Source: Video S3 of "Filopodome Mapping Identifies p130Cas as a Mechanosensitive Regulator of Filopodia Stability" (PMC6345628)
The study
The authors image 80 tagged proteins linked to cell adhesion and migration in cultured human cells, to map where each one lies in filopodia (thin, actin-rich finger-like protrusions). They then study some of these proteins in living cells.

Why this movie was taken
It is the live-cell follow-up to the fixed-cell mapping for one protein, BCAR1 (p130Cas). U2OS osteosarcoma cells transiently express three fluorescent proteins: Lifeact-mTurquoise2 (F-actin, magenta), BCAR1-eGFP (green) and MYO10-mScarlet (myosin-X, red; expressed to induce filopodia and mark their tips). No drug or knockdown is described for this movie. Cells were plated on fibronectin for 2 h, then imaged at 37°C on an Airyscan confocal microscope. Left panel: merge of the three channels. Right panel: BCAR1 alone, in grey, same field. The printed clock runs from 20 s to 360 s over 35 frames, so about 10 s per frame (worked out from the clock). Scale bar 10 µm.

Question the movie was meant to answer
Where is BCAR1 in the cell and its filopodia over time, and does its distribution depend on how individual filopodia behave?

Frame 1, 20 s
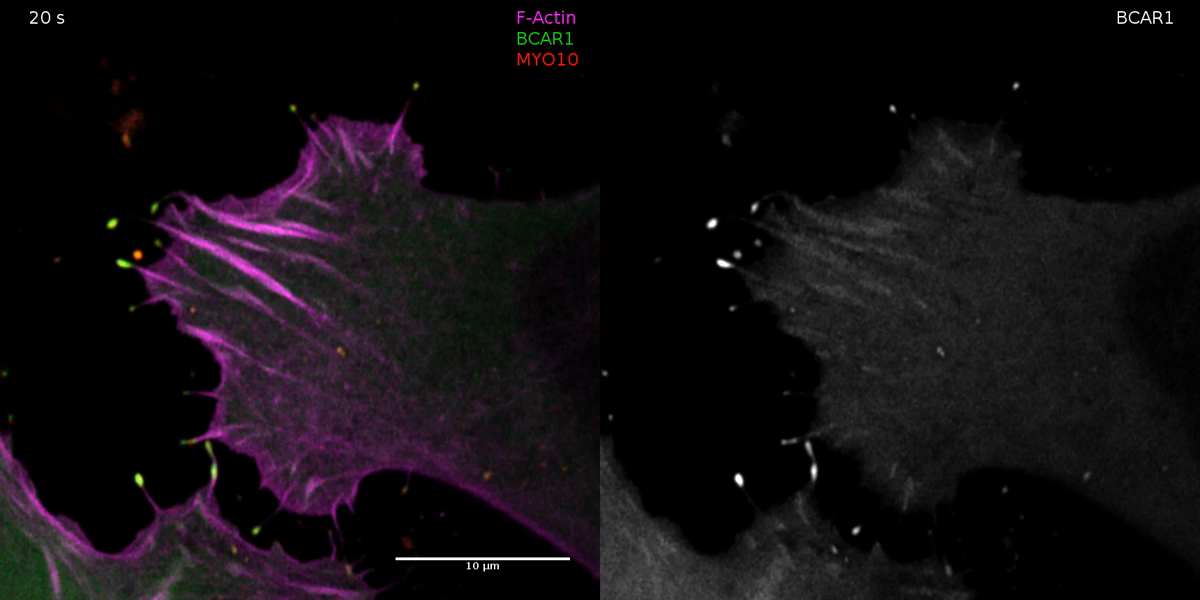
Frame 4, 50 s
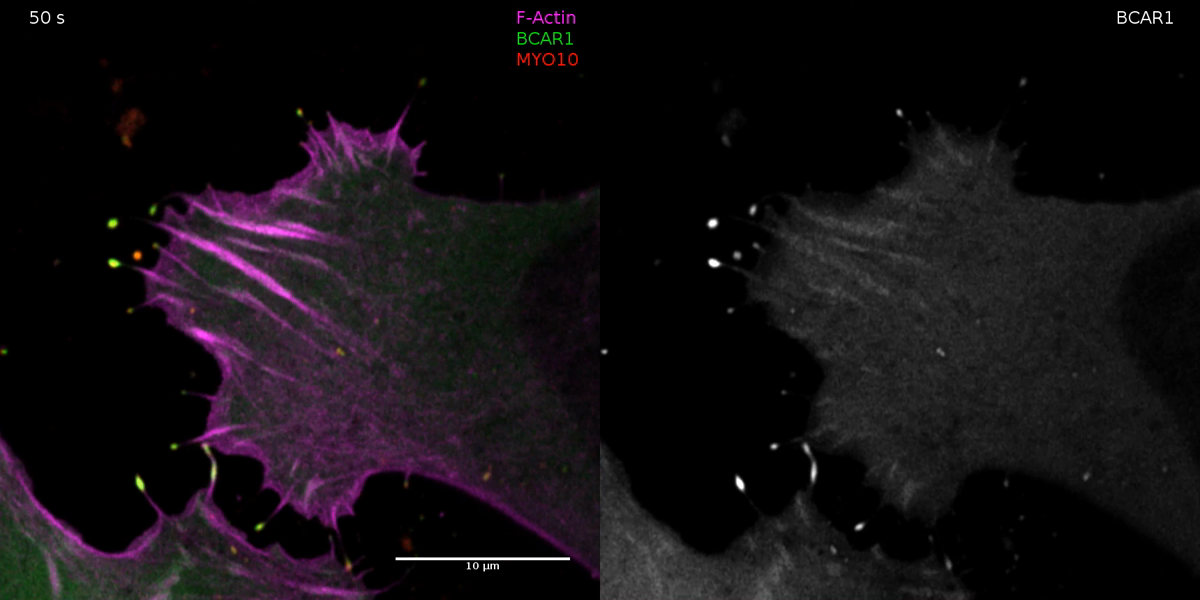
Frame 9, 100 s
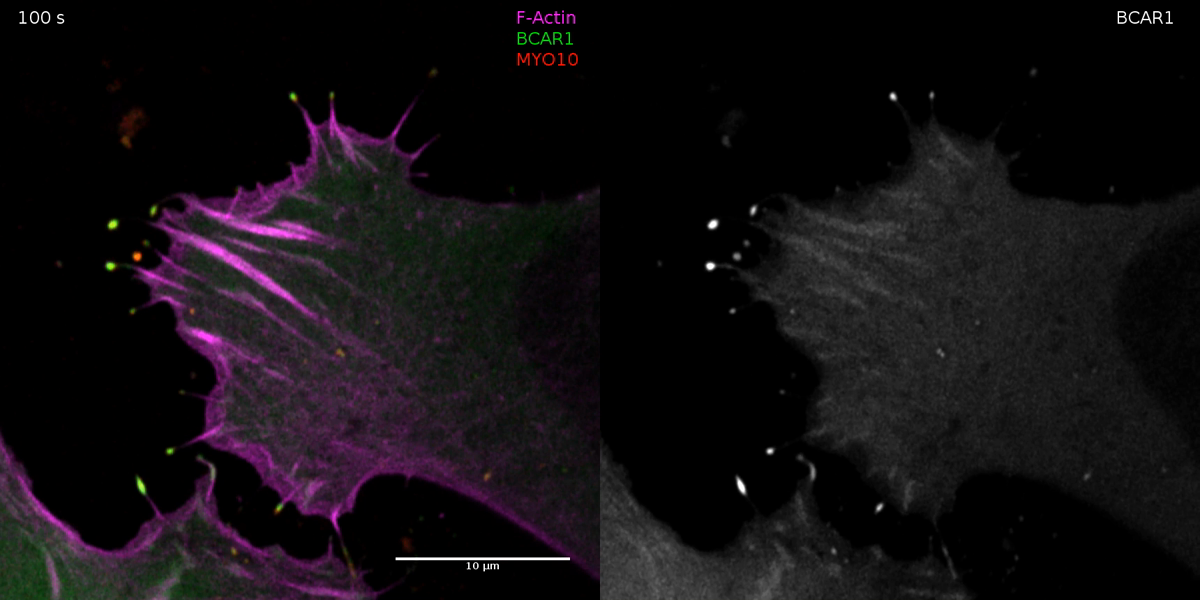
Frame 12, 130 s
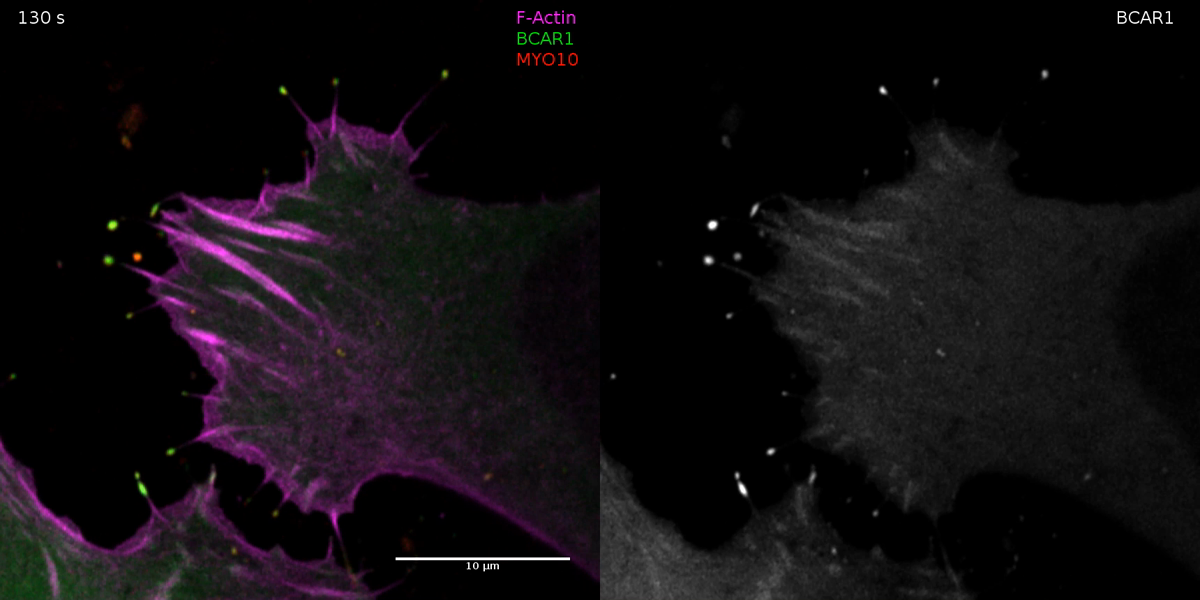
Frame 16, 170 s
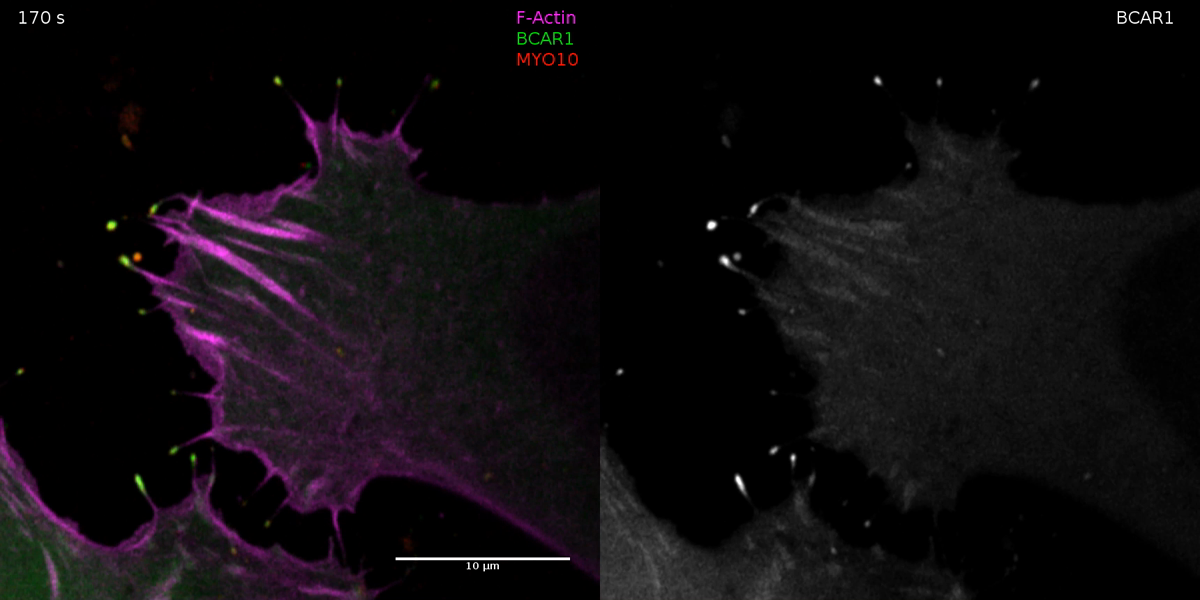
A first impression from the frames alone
A filopodium poor in BCAR1 stays in place for minutes, a counter-example to stability going with BCAR1 enrichment. Seen: this short filopodium has a visible, straight actin shaft and a faint tip. It keeps nearly the same position and length from the first frame until the sheet engulfs it at about 290-310 s. Its tip BCAR1 stays far below that of the anchored left-edge tip. Established: stable filopodia are usually taken to have integrin-based tip adhesions. Inference: either strong BCAR1 is not needed for persistence, or this filopodium is passively stable (short, little pulled, perhaps unattached). Load rather than stability may then set BCAR1 level. My summary said the steadiest tips keep strong BCAR1, and this case weakens that.

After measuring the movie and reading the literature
A dim filopodium tip lasts, but moves
One thin cell finger with a faint tip survives for nearly five minutes, but it grows and then shrinks rather than staying put, and its tip is about as poor in the motor protein myosin-X as in the adhesion protein BCAR1, so it looks like a small tip and not one that specifically lacks BCAR1.

First, what could not be tested: contact with the substrate, force, height above the focal plane and untagged BCAR1. Any cause for the faint tip is therefore inference.

The first reader proposed that a short filopodium on the lower-left margin keeps its place for minutes although its tip holds little BCAR1, which weakens a link between BCAR1 and stability.

The filopodium is real and is a single object: its tip makes one unbroken line in BCAR1 and MYO10 from 20 to 300 s. Its tip is the faintest of 11 measured, at least about 12 times below the anchored left-edge tip, which saturates the display.

Two parts of the description fail. It does not hold position or length. It rests for two minutes, protrudes at 0.7 µm/min, pauses at about 2.4 µm, then retracts at 0.8 µm/min to meet a sheet edge advancing at 0.3 µm/min. Its tip covers 1.1 µm; the same tracker gives 0.16 µm for the anchored tip. It is persistent, not stationary. The paper's stability measure is spot lifetime, by which it would count as stable.

Nor is it specifically poor in BCAR1: it is the lowest of 11 in MYO10 too, and its ratio, 1.83, is ordinary. Across the 11 tips the two markers rise together (rho 0.96), also in the 7 little-saturated ones. The simplest reading is a small tip complex. Three results temper this: within this tip the markers do not covary over time (rho 0.01; they do in 9 of 11 tips); one orange dot is rich in MYO10 with little BCAR1; and defocus would dim both channels.

Does BCAR1 go with stillness? Across 11 tips there is no significant link (rho about -0.35), and without this filopodium the trend with range is -0.50, p 0.14, so the reader is right that it weakens such a trend. Three of 11 tips lose BCAR1 in faster steps. A moderate link is not excluded. Load as the cause is untested; the paper's insensitivity of tip BCAR1 to SRC, FAK and contractility block speaks against it.

The paper already says of this movie that BCAR1 is at tips regardless of stability, and its knockdown lowers but does not abolish long-lived filopodia. Myo10 per filopodium is known to vary widely in U2OS cells. Dim tips also last minutes in Videos S4 and S6, though brighter ones last slightly longer.

What survives is modest: in 1 filopodium, strong tagged BCAR1 was not needed to last nearly five minutes.

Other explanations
1) Out of focus, about 18%. For: both channels dim together; shared focus could also create part of the across-tip and within-tip correlation. Against: shaft and tip sharp and continuous through frames 1-28; brightness steady in four phases over 1.1 µm. No z-stack, not excluded.
2) Load sets BCAR1 level, about 12%. For: the stillest tip (range 0.16 µm) is among the brightest; 3 of 11 tips lose BCAR1 in faster steps; tip pY410-BCAR1 rises on stiff gel in Fig. 6F, but that is phosphorylation, not amount. Against: tip recruitment reported insensitive to SRC, FAK or myosin II inhibition; MYO10 falls in parallel; a bright tip (120,262) moved 2.4 µm. No force here, so not tested.
3) Weakly anchored for the whole period: under 5%, since it grows and retracts. Tethered in frames 1-12 only: possible, untested.
4) Serial replacement: about 1%, unbroken kymograph.
5) Drift or bleaching: under 2%; debris fixed, body BCAR1 24.5, 18.8, 23.2 in frames 1, 18, 35 (the mid-movie dip is unexplained, perhaps focus or display).

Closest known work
Nearest: PMC6345628 (source, opened): same movie, BCAR1 at tips regardless of stability. Same: BCAR1 and stability need not go together. Left as new: only one traced example with amounts, and the marker proportionality in 11 tips.
PMC11527427 (opened): Myo10 per filopodium in U2OS is log-normal with a vast range; elongation and retraction speed fall with more Myo10, more variable when scarce. Same: wide range of tip size. Differs: no BCAR1, speed and not persistence.
PMC6689027 (opened): lifetime of MYO10 filopodia goes with myosin IIA at the base (45 of 54 with it last over 240 s, only 4 without). Differs: no BCAR1.
PMC5626553 (opened): ENA/VASP level at the tip relates to movement only in a subset of filopodia. Differs: protein and cell.
PMC8456781 (abstract only): talin and MYO10 activate integrin at tips.

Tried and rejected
Serial replacement, drift and bleaching checked and rejected. First automatic all-spot tracking mixed tips with cell-edge and debris spots; its correlations are not used and 11 hand-seeded tips replaced it. First S6/S4 tracking followed inset box lines; rerun with lines masked. Saturation tested by restricting to little-saturated tips: marker correlation holds at n = 7; the never-saturated set has only n = 3 and is not informative. Claim that BCAR1 level is unchanged by tip behaviour in general: dropped, because 3 of 11 tips show a negative link with step speed and it holds only for the focal tip. MYO10 is red minus blue from a compressed merge, an approximation; spectral bleed-through between channels cannot be excluded.

